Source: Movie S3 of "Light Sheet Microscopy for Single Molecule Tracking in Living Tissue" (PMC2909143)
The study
The authors build a microscope that lights the sample from the side with a thin laser light sheet (about 3 µm thick) and records with a fast, sensitive camera. They test it on fluorescent molecules in solution and inside nuclei of living salivary glands dissected from larvae of the midge Chironomus tentans.

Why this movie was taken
It is the test on native messenger RNA-protein particles (mRNPs) in tissue, with nuclei 100 to 200 µm from the coverslip. The RNA-binding protein hrp36, labelled with the red dye ATTO647N, was microinjected into a gland cell nucleus and filmed about 10 min later, to allow time for it to be built into newly formed mRNPs. Single greyscale channel, 638 nm excitation; brightness reports labelled hrp36. One panel, one optical plane, 200 frames at 49.46 Hz (about 20 ms per frame, about 4 s in total). Field of view 19.2 × 19.2 µm (150 nm per pixel); no clock or scale bar is printed.

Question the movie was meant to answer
Can individual hrp36-labelled particles be made out and followed in a nucleus deep in living tissue, and how do they behave from frame to frame?

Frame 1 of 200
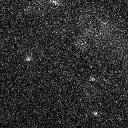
Salivary gland cells of the Chironomus larva make huge amounts of secretory protein, and their giant nuclei hold polytene chromosomes whose puffs, the Balbiani rings, transcribe very long mRNAs. From other work, hrp36, an hnRNP A1-like protein, coats these transcripts while they are still being made. It travels with them as mRNPs through the nucleoplasm, through the nuclear pores and into the cytoplasm. Injected labelled hrp36 should therefore join the native pool and mark new particles. The experiment asks whether single mRNPs wander freely between chromosomes and pores, or slow down and pause on the way.

About 10 min after injection, a few hrp36 assemblies already stand out from the nucleoplasm: compact spots at the left, right of centre, low on the right and at the upper edge. Free hrp36 would probably move close to a micrometre within a 20 ms exposure and smear out, so these spots are probably hrp36 carried by something larger and slower, most likely mRNPs, although dye-protein aggregates are possible. The broad haze at the upper right could be unbound or out-of-focus hrp36, or protein gathered near a chromosome; with no chromosome marker, I can't tell. Single-pixel flecks are probably camera noise. One frame says nothing yet about mobility.

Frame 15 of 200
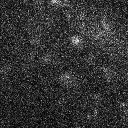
The hrp36 particles do not share one kind of motion: over about 0.28 s some held their ground while others drifted through. The left particle stayed within a few tenths of a micrometre for about 0.14 s, then broadened, dimmed and was lost. The one right of centre spread out and vanished sooner. Blurring before loss suggests that these particles diffused out of the thin light sheet; a bleaching dye would dim without spreading.

The low-right particle wandered about 1 µm away and came back, then grew faint, more like a random walk than directed transport. Meanwhile a diffuse patch below the upper-right haze sharpened into a bright particle, probably by rising or sinking into focus, and another broad one appeared near the centre.

The signal at the upper edge barely moved, so it is probably bound to something large or is an aggregate. The haze also persists, which favours a local hrp36 concentration or a steady out-of-focus source over a passing particle.

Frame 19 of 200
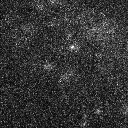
The hrp36 particles keep moving mostly as independent diffusers. Over about 80 ms the brightest one travelled roughly 1 µm away from its earlier site in steps of a few tenths of a micrometre, then barely moved over the last frame. It blurred midway and sharpened again, probably by shifting slightly through the focal plane. That mobility, very roughly 1 to 2 µm²/s, is too slow for free protein and suits an mRNP in open nucleoplasm.

A fainter particle left of centre made a similar run, but the central one reversed its course and the low-right one stayed within about half a micrometre. Drift of the whole nucleus therefore can't explain the runs, and a pause of one frame doesn't show binding.

The low-right signal sharpened before weakening; if it is the same particle, its earlier dimming was not bleaching. The upper-edge signal lost about 40% of its brightness above background between two consecutive frames, then held steady in the same place. A single-step loss without movement suits one label bleaching, or one labelled protein leaving, on something that does not move, so it still looks bound or aggregated.

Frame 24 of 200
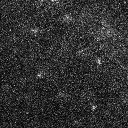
The hrp36 particles now behave differently from one another, and one seems to change its own mobility. The particle left of centre stayed within about 0.3 µm for 60 ms, then moved about 0.5 µm and finally more than 1 µm. That last step is large for diffusion near 1 µm²/s. It may mean that an mRNP escaped from a brief hold-up, or that a second particle replaced it; a single jump can't separate these.

The low-right particle kept its focus and crept about 0.9 µm in short steps, consistent with slow diffusion. The brightest one spread to a patch a couple of micrometres wide and almost vanished, so it probably left the focal plane, while an upper-left patch tightened into a spot. A compact particle also appeared at the right and was seen on and off within about 1 µm.

The upper-edge signal holds the lower level it fell to and keeps its place, as an immobile object that has lost part of its label would. A separate particle came into focus about 2 µm along the edge from it.

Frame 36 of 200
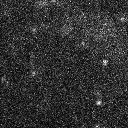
The hrp36 particles can now be followed long enough to compare their mobilities. The low-right one stays visible throughout this 0.24 s, making uneven, reversing steps of roughly 0.1 to 0.8 µm per 40 ms and ending about 1 µm from its start. That fits diffusion near 1 µm²/s, so its earlier creep need not have been a separate slow state. It blurs and then sharpens again, so it probably stayed near the light sheet.

The right-hand particle spread and dimmed about 1 µm away, then a compact signal returned close to the original site and shifted only about 0.3 µm over the last 80 ms. This is probably one mRNP crossing the focal plane, but replacement is possible, and the quiet spell is too short to show binding.

The faint upper-left signal stays within about half a micrometre for the whole interval, making it a better candidate for a hindered or tethered mRNP, perhaps near chromatin. New compact spots near the edges suggest that further particles entered focus.

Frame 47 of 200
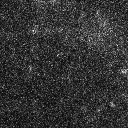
The nucleoplasm lets one hrp36 particle travel far while another stays put, the clearest mobility contrast so far. The right-hand particle leaves its quiet spell and covers about 3 µm in 0.22 s, toward the edge of the field, in uneven steps of roughly 0.4 to 0.8 µm. Its steps suggest diffusion at a few µm²/s. The unusually straight path is probably a chance run: its net speed, about 14 µm/s, is much faster than typical motor transport, and its neighbours don't share the drift. The earlier pause therefore wasn't lasting binding.

The upper-left signal flickers but stays within about 0.8 µm, strengthening the case for a hindered or tethered mRNP. The low-right particle crept, then dimmed beyond secure tracking; later spots nearby may be others.

Below the haze, a broad patch sharpened into a bright particle, then was nearly gone within 40 ms. Its sharpening suggests entry into focus; its loss could be bleaching or axial escape.

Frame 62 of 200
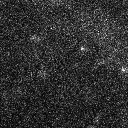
The particle that ran 3 µm may now have slowed. For about half of this 0.3 s its centre lay at the field edge or beyond it, so the outward excursion of half a micrometre is only a minimum. Once back in full view it moved about 0.5 µm in 80 ms, where diffusion at a few µm²/s would typically carry it about 1 µm. This mRNP may have met a hindrance, perhaps a dense nuclear structure, but a chance quiet spell or a swap with a second particle would look the same.

The upper-left particle crept about 1 µm in small steps, beyond its earlier range. That weakens my tethering idea: slow diffusion, or loose confinement that shifts, fits better.

Below the haze, a broad patch wandered less than 1 µm, then stepped about 1 µm in 20 ms as it sharpened and crept on until it lay 1.5 µm away. Its signal was never lost, so this is probably one mRNP moving off as it came into focus.

The low-right spots were lost and others appeared for only a frame or two, as expected of mobile particles crossing a thin sheet.

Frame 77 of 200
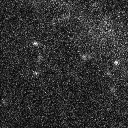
The hrp36 particle at the field edge seems to switch mobility again, as an mRNP meeting and leaving obstacles might. It kept within about 0.9 µm for 0.2 s, dimming and sharpening on the way. A bright particle then lay roughly 1.5 µm inward within 60 ms and turned about 0.9 µm in the next 40 ms, steps that fit a few µm²/s or more. The inward return supports my reading of the earlier outward run as chance diffusion. The release is less certain, because the signal was faint before the jump and other particles lay nearby, so a swap remains possible.

The upper-left particle sharpened while creeping about 0.8 µm over 80 ms, then kept within about half a micrometre for 0.16 s. Since it tightened into a spot about 1.1 s ago it has been followed almost without a break and has moved about 2 µm, so it is not tethered. Diffusion at about 0.5 µm²/s produces quiet spells this short by chance, so they need not be hold-ups.

The particle below the haze moved about 1 µm, blurred almost beyond detection, then reappeared nearby, probably after an axial excursion. Its return, with other spots sharpening at the lower left, argues against bleaching as the main cause of losses.

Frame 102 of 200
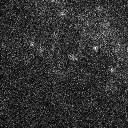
The upper-left hrp36 particle remains the slow member of a mobile population. It stays within roughly 0.7 µm for 0.5 s, where diffusion at 1 µm²/s would typically give a net shift near 1.4 µm. It fades and recovers in place, so it probably moved a little through the light sheet. Its short steps suit about 0.3 µm²/s; slow diffusion or loose confinement would both fit.

A neighbour only about 2 µm away also stayed put for a while: a faint spot kept within about 0.6 µm for 0.2 s, then faded in place. A broader signal about 1.8 µm from it came into focus while it was still visible, so these are two particles and no jump took place. For that short time the slowing was shared by this neighbour, although both could be slow by chance.

The edge particle made steps of about 0.3 to 0.8 µm per 80 ms, nearer 1 µm²/s than the faster rate I inferred before, then was lost; a spot later reappeared nearby. Other particles came into focus below the haze, while the lower nucleoplasm lost its spots, consistent with turnover through the thin sheet.

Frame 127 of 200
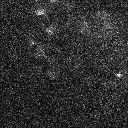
The upper-left hrp36 particle still looks simply slow, and this stretch doesn't show that it is caged. It wandered over about 1.2 µm and ended only about 0.3 µm from its start after 0.5 s, but at its local mobility near 0.5 µm²/s a free particle would come back that close by chance roughly one time in fifteen. Since it sharpened about 2 s ago it has moved about 1.9 µm in all, as free diffusion at 0.4 to 0.5 µm²/s would predict. In other work on these nuclei, Balbiani ring mRNPs include a slow fraction of about 0.3 µm²/s, ascribed to brief contacts with fibrogranular clusters in the chromatin-free nucleoplasm [PMC4333372]; that could apply here.

The central particle kept within about 0.7 µm for 0.14 s, then moved about 1.5 µm in the next 0.1 s, so its quiet spell was not lasting binding. On the right, a bright particle came into focus near the edge while another was still in view beside it, so they are separate; it moved about 1 µm in the last 0.12 s.

Two particles also appeared above the slow one, while the lower nucleoplasm stayed nearly empty, so hrp36 particles may be unevenly distributed here.

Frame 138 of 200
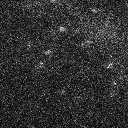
The nucleoplasm still slows one hrp36 particle while its neighbours roam. The upper-left particle flickers but stays within about 0.6 µm for 0.22 s, whereas the faint one beside it creeps about 1.2 µm away. Whatever slows the first therefore doesn't seem to act on the whole neighbourhood; a larger particle or brief contacts with nuclear structures are both possible.

Of the two particles above, the upper one probably moved about 2 µm in 40 ms until their signals overlapped. A single signal stayed nearly still until frame 134, then moved about 1.8 µm in 80 ms and sharpened. This could be an mRNP released from a brief hold-up, but the overlap means the two may have swapped identity.

A particle in the lower centre wandered and then moved about 2 µm over 0.1 s, while the right-edge particle dimmed and probably drifted about 1.4 µm and another came into focus nearby.

Faint particles appeared in the lower nucleoplasm, weakening my suggestion of uneven distribution; its emptiness was probably partly chance.

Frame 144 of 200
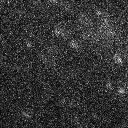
The nucleoplasm again shows neighbouring hrp36 particles moving to very different extents, now side by side. Near the lower right edge, one particle made a step of about 0.5 µm, then kept within about 0.6 µm for 0.1 s, while a brighter one roughly 2 µm away moved about 1.8 µm along the edge in 80 ms. Shared drift can't explain that, but slow diffusion below 1 µm²/s would account for the quiet one without binding. The particle above them made uneven, partly reversing steps of 0.2 to 0.8 µm, a local mobility near 2 µm²/s.

On the left, the faint outermost particle shifted only about 0.3 µm in 0.12 s. It lies where the slow upper-left particle was last seen, so it is probably the same mRNP, now dimmer because it lies off the focal plane. The two brighter particles beside it broadened and became too faint to follow securely.

The particle above them went about 1 µm one way, blurred, and probably came back 1.5 µm or more within 40 ms, a reversal that argues against directed transport. Patches below the haze and at the lower left came into view, so turnover through the light sheet continues.

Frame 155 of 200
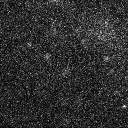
Two slow hrp36 particles now share the left nucleoplasm. The faint outermost one wandered within about 0.7 µm for 0.22 s and ended almost where it began, a local mobility near 0.1 to 0.2 µm²/s. Beside it, about 2.5 µm away, a diffuse patch sharpened into a compact particle, then stayed within about 0.6 µm for 0.14 s. Slow diffusion explains both without a cage, although transient contacts with nuclear structures may be what makes it slow.

Their neighbours were more mobile. The central particle made steps of up to about 0.85 µm per 40 ms, and the one at the lower right edge covered about 2.3 µm in 0.22 s, with a fast step of 1.1 µm amid slower ones. Both suit diffusion at about 2 µm²/s. A particle on the right kept within about 0.7 µm for 0.14 s, then moved 1 µm, so its quiet spell needn't mean binding.

The particle above the left pair blurred and weakened, probably leaving focus, and the lower-left one was lost within 80 ms.

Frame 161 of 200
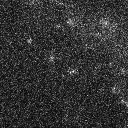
The nucleoplasm now holds the outermost left hrp36 particle more tightly than at any earlier moment. After one step of about 0.5 µm, this particle stayed within roughly 0.1 µm for 0.1 s, near the limit of locating so faint a spot. Even its own slow diffusion, near 0.4 µm²/s over the whole track so far, would typically carry it about 0.4 µm, and should hardly ever leave it this still by chance. Brief binding therefore fits better than slow wandering. In other work on Balbiani ring mRNPs, most such slow spells lay away from the chromosomes and transient contacts with fibrogranular clusters were the suspected cause [PMC4333372]; this movie can't identify the partner.

Its neighbour parted from it: that particle stayed within about 0.3 µm for 80 ms while sharpening, then broadened and moved about 0.7 µm in 40 ms. It was probably delayed only briefly, if at all.

The central particle sharpened, blurred and ended about 1 µm away, while the one at the lower right edge slowed to about half a micrometre net in 0.12 s. On the right, two nearby particles make identities unsafe after 60 ms. A patch beside the haze and another at the lower right came into view, so exchange through the light sheet continues.

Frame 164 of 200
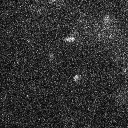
The nucleoplasm still holds the outermost left hrp36 particle back, extending the case for brief binding by 60 ms: it shifts only about 0.2 to 0.3 µm, then fades almost to background. Its neighbour sharpens and fades in much the same way while keeping within about 0.4 µm, so the move that parted them gave way to another pause. Dimming in place suggests that both mRNPs slipped axially out of focus, although dye bleaching or blinking is possible.

The central particle stays mobile and becomes more compact, moving about 1.1 µm in steps of 0.3 to 0.6 µm, which fits diffusion at 2 to 3 µm²/s. The patch beside the haze fades, a fainter spot lies about 1.6 µm away 40 ms later, and a bright streak about 1.5 µm long lies a further 1 µm on after 20 ms. If these are one particle, it moved at roughly 15 µm²/s, too fast for the mRNPs here and nearer to a small complex or free protein; two or three unrelated particles are at least as likely. The streak itself could be motion during the exposure or two adjacent mRNPs. The pair near the lower right edge blurs beyond secure tracking.

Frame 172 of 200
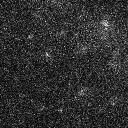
The nucleoplasm returns both restrained hrp36 particles on the left to focus, which favours my axial-slip reading over bleaching, although dye blinking could also restore them. The outermost one reappears close to its old site and keeps within about 0.4 µm until frame 169, then shifts about 0.5 µm. Its neighbour sharpens strongly in place, staying within about 0.5 µm for 0.1 s before drifting. Both pauses therefore look brief, set within slow diffusion at roughly 0.4 to 0.5 µm²/s.

The streak shrinks to one compact spot within 20 ms, favouring motion during the exposure over two lasting neighbours. If the next spot is the same particle, it moved about 2 µm in 40 ms, nearly paused, moved about 0.8 µm, then blurred away. The central particle travels about 2.2 µm in all, slowly at first and then faster.

Inside the haze, a core has been brightening and now stands about twice as far above its surroundings as at the previous note, while keeping within about 0.7 µm. The haze around it does not brighten. That suits one slow hrp36 particle entering focus at, or in front of, the haze; it may be held near a chromosome, but without a chromosome marker that is a guess.

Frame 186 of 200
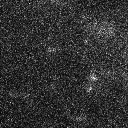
The nucleoplasm lets the last restrained hrp36 particle on the left creep on as a slow diffuser rather than an mRNP bound in place. This particle barely moved for 40 ms, blurred, then crept about 0.7 µm over the next 0.1 s and lay about 0.8 µm from its start by 0.28 s. It stayed faintly visible in almost every frame, so the link is fairly secure, and the shift suits roughly 0.5 µm²/s. Its outermost companion drifted about half a micrometre, faded within about 0.1 s and was not securely seen again. It had been followed almost without a break for about 3 s; bleaching or axial escape can't be separated as the cause.

In the lower centre, a more mobile particle turned back twice in steps of about 0.4 to 1 µm per 40 to 60 ms, ending only 1.2 µm away: diffusion at a few µm²/s without directed transport. A brighter particle then appeared about 1.9 µm from it within 40 ms, probably entering focus.

The haze persists at constant brightness while its core dims back into it within about 0.15 s, so the core may be a slow mRNP that passed through the light sheet in front of a steady source.

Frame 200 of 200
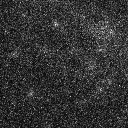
The nucleoplasm ends the movie with hrp36 particles still wandering independently. The brightest newcomer sharpened strongly, moving only about 0.5 µm per step until frame 193. Within 40 ms it dwindled to a fainter signal about 1.2 µm away, which then broadened. Axial escape probably explains this, though bleaching and replacement by another particle remain possible.

Its mobile companion stayed trackable for 0.28 s, making uneven steps of 0.3 to 1 µm and ending about 1.5 µm from its start. That fits diffusion near 2 µm²/s, typical of the mobile tracks here. The slow particle left of centre crept about 1 µm in 0.18 s, sharpened strongly in frames 195 and 196, and stayed detectable within about 0.7 µm until frame 199. It has now been followed for about a second near 0.5 µm²/s, which favours slow diffusion over lasting binding.

Particles coming into focus at the left and above it show that bleaching hasn't exhausted the labelled pool: as many are in view as at the start. Together, the tracks suggest that mRNPs explore the nucleus by diffusion, with pauses and slow spells but no sustained directed transport. The haze persists, its source unresolved.

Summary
From other work, hrp36 joins nascent transcripts in Chironomus salivary gland nuclei and stays with the mRNPs through export [PMC5501912]. The moving spots are therefore probably mRNPs carrying labelled hrp36, though the movie cannot show their RNA. They were present from the start and mostly wandered independently, with reversing steps that suggest diffusion near 2 µm²/s.

Two particles on the left were clearly slower. One was followed almost without a break from 0.4 to 3.5 s at about 0.4 µm²/s, its displacement growing with time as in free diffusion. It paused most tightly near 3.2 s, within about 0.1 µm for 0.12 s, which suggests brief binding. The second crept at about 0.5 µm²/s from about 2.9 s to the end. By contrast, another particle ran about 3 µm between 0.71 and 0.93 s, then lay at the field edge; a probable return inward by 1.5 s argues against directed transport.

Particles often blurred, vanished or sharpened, consistent with crossing the thin light sheet. Spot numbers and overall brightness did not fall, so bleaching had not exhausted the label. A broad upper-right haze and an immobile upper-edge signal persisted throughout; the latter lost about 40% of its brightness in one step at 0.3 s.

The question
Yes, with limits. Individual hrp36-labelled particles can be made out deep in the tissue: compact spots stand clear of the background in frames 1, 36 and 127. Several mobile ones can be followed for 0.1 to 0.5 s, such as the fast one in frames 36–47, and the slow upper-left one for about 3 s (frames 22–173). They make uneven, independent, often reversing steps, with quiet spells but no sustained directed transport. Microinjected 500 kDa dextran in another such nucleus moves about twice as fast as the mobile spots, as expected if these are large complexes.

Identity is the weak point. Particles leave focus, overlap and may swap, so short quiet spells cannot establish binding. Nor does the movie prove that each spot is one mRNP rather than an hrp36 or dye aggregate.

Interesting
1. The long upper-left track (frames 22–173) moved about five times more slowly than most spots. Labelled Balbiani ring mRNPs in these nuclei show components near 0.3 and 1.4 µm²/s, with slowing ascribed to fibrogranular clusters in the chromatin-free nucleoplasm [PMC4333372]. A larger particle or an aggregate would also be slow. I am fairly confident of the slowness and moderately confident of the pause near frame 160; the cause is open. Track particles with inert beads of mRNP size and a DNA marker, and ask whether pauses occur only for mRNPs.

2. The haze stayed constant while a core inside it brightened to a peak near frame 170 and faded by about frame 180. The core could be a slow mRNP crossing focus, and the haze hrp36 gathered at a transcription site, but steady out-of-focus fluorescence is equally possible, so confidence is low. Mark DNA or a Balbiani ring gene, take a focal series, and test whether blocking transcription removes the haze.

3. The edge particle seemed to change mobility, running in frames 36–47 and slowing in 47–72. An mRNP might alternate between open nucleoplasm and obstacles. Confidence is low, since its centre was at or beyond the field edge in frames 50–57. Track RNA and hrp36 in two colours through three dimensions, then compare one-state and switching diffusion models.

